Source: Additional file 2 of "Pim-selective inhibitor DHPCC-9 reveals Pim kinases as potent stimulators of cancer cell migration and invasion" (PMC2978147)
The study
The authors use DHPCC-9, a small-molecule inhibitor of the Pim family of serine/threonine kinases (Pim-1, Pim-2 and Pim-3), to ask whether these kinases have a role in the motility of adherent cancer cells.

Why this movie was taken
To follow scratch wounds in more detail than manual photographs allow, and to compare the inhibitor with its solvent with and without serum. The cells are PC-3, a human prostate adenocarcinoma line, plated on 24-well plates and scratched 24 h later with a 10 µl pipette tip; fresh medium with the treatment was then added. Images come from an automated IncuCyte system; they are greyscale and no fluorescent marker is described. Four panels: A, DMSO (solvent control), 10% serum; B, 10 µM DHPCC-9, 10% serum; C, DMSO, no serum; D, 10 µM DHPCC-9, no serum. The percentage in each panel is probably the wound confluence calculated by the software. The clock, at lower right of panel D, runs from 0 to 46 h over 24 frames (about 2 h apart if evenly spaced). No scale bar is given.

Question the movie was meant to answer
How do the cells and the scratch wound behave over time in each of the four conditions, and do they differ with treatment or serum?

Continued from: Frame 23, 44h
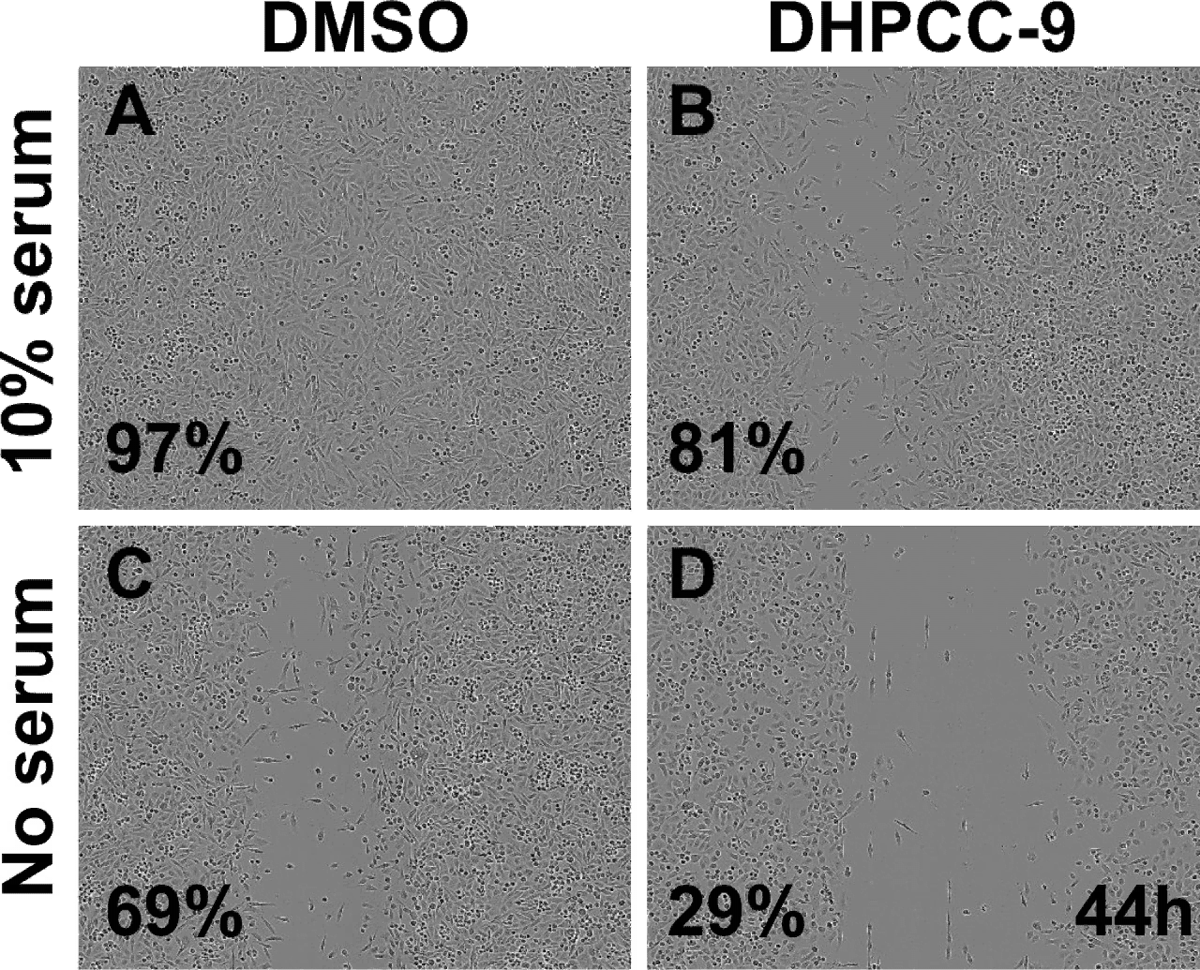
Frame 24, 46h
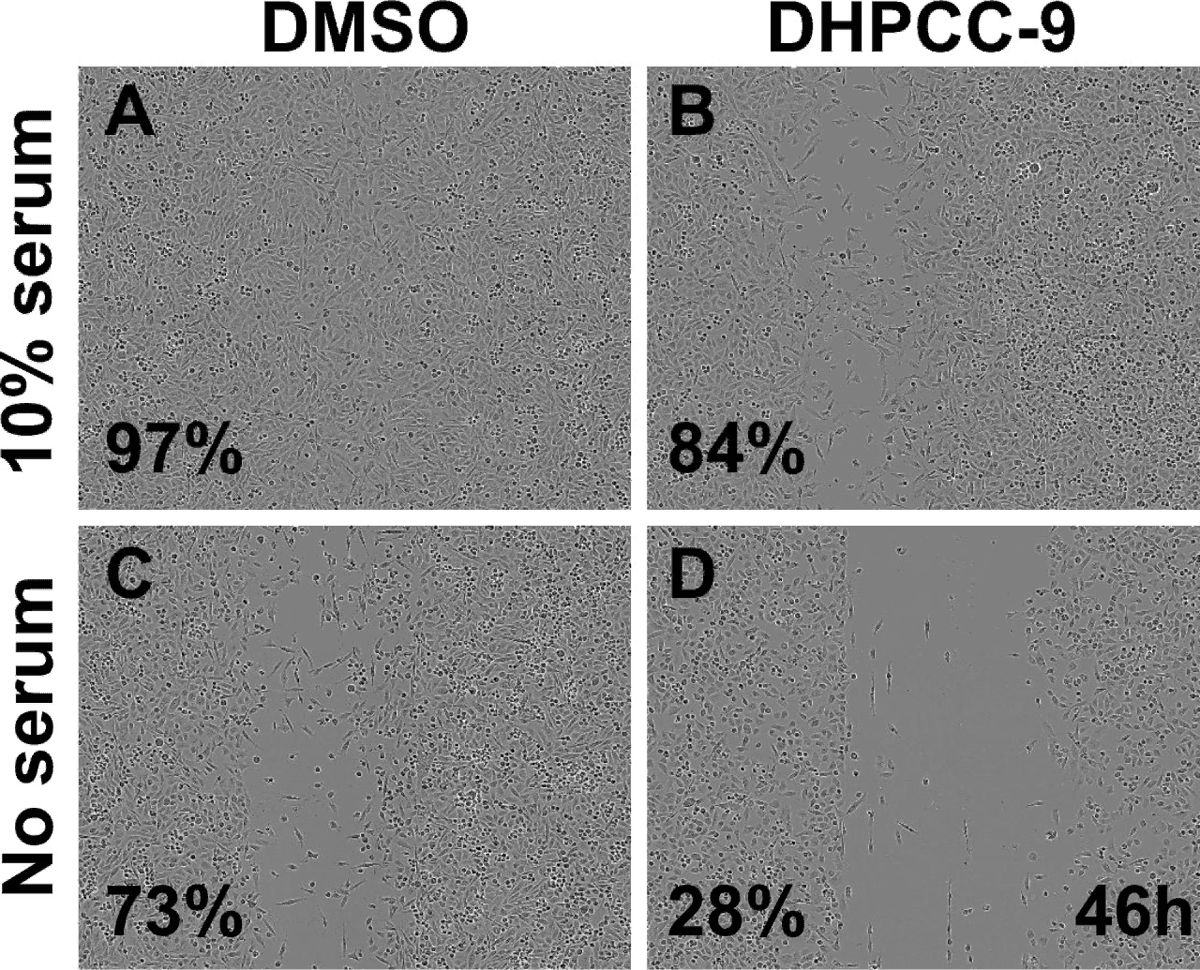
With serum, the inhibited cells are still crawling at the end. In B (81 to 84%), cells from the two margins mingle more at mid-height, although pockets above and below remain open. B is now about where A was near 29 h, so DHPCC-9 has delayed closure by roughly 17 h without arresting it. A holds its closed layer at 97%.

Without serum, C's cells repopulate the upper gap, with more spindle cells there and loose cells beside the right margin (69 to 73%). The thinning I noted at 44 h was therefore temporary, and the lower left margin stays straight. D (29 to 28%) does not advance, and several stretched strays keep their places.

Starting from 1–7%, the four wells end at 97, 84, 73 and 28%. This fits Pim activity supporting motility, probably more critically when serum signals are missing. In other work DHPCC-9 slowed PC-3 wound closure at 24 h with little loss of viability, but viability fell strongly by 72 h (PMC4467846), so the late hours here are harder to read as motility alone. D's sparse start, C's early left-sided advance and many strays, and unmeasured division and survival limit the reading, and an inhibitor alone cannot exclude off-target effects.

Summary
PC-3 cells close a scratch mainly by crawling into it one by one, as elongated, loosely attached cells. Over the first 2 h, rounded cells in A and B re-spread, a few strays in C re-attached, and C's left margin was already stepping in. From 4–8 h the serum-fed margins advanced. A's fronts nearly met in places by 24 h (68%), intermingled by 34 h (93%), then levelled off at 97% as free space ran out. With DHPCC-9, B's cells still polarised and crawled, but from 8 to 26 h its fronts closed at about two-thirds of A's speed: 44% at 24 h, 71% at 38 h and 84% at 46 h, about 17 h behind A.

Without serum, C's left margin supplied most of the early gain, without needing serum to crawl, then nearly stopped at a straight line by about 18–20 h. Its right margin held a straight line from about 4 to 16 h, then leaked cells and crept past it; these cells and strays supplied the later gains, to 73%. D's score reached 28%, but its left edge moved only about 5% of the gap before stopping at its own line, and its cells stayed attached.

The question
The movie answers this partly. It clearly shows that the wells differ, and the 14, 24, 38 and 46 h frames show it best. With serum, DHPCC-9 slows closure without stopping it. Without serum, solvent-treated cells close incompletely and inhibitor-treated cells barely advance. This supports a role for Pim kinases in motility. B's right-hand sheet packs in roughly a third more cells over the movie, as A's does, so a general loss of cells is an unlikely reason for its delay.

The size of the serum-free effect is less certain. C's left margin began well short of its straight line and had about a quarter of the gap to cross freely, whereas D's began almost on its line. C also held many strays, D was sparse, and the percentage sometimes moves without the cells: C's jump at 22 h is too large, and D's rise at 24 h has no matching advance. One field per condition, unmeasured division and survival, and possible off-target effects prevent a firm link to Pim or to migration speed alone. Other work found DHPCC-9 slowed PC-3 wounds at 24 h with little loss of viability, but large loss by 72 h (PMC4467846).

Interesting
First, without serum, margins stop at straight lines and strays lie stretched parallel to the scratch, some in nearly the same places from 24 to 46 h in D. Scratching can damage or remove matrix (PMC12731330), so scored plastic or scraped matrix may guide or trap cells, with serum proteins masking it. C's right side shows the barrier can be crossed. I am moderately sure; compare scratches with removable inserts, with and without fibronectin coating.

Second, DHPCC-9 seems to cost more without serum, where D nearly arrests. Serum signals may partly bypass Pim, or serum proteins may bind the drug and lower its free dose. Confidence is low to moderate; test wells matched for density and margin position, dose series, Pim knockdown, and added growth factors or lysophospholipids.

Third, between about 12 and 22 h the elongated share of cells in D's sheet falls from roughly a third or more to about a fifth, while C's stays near a third. B shows a smaller, later fall, but its sheet is also crowded. D is sparse, so crowding does not explain it; Pim inhibition without serum may weaken polarity or survival. I am moderately sure of the change, unsure of the cause; restore serum, vary density, stain for death and track single cells.

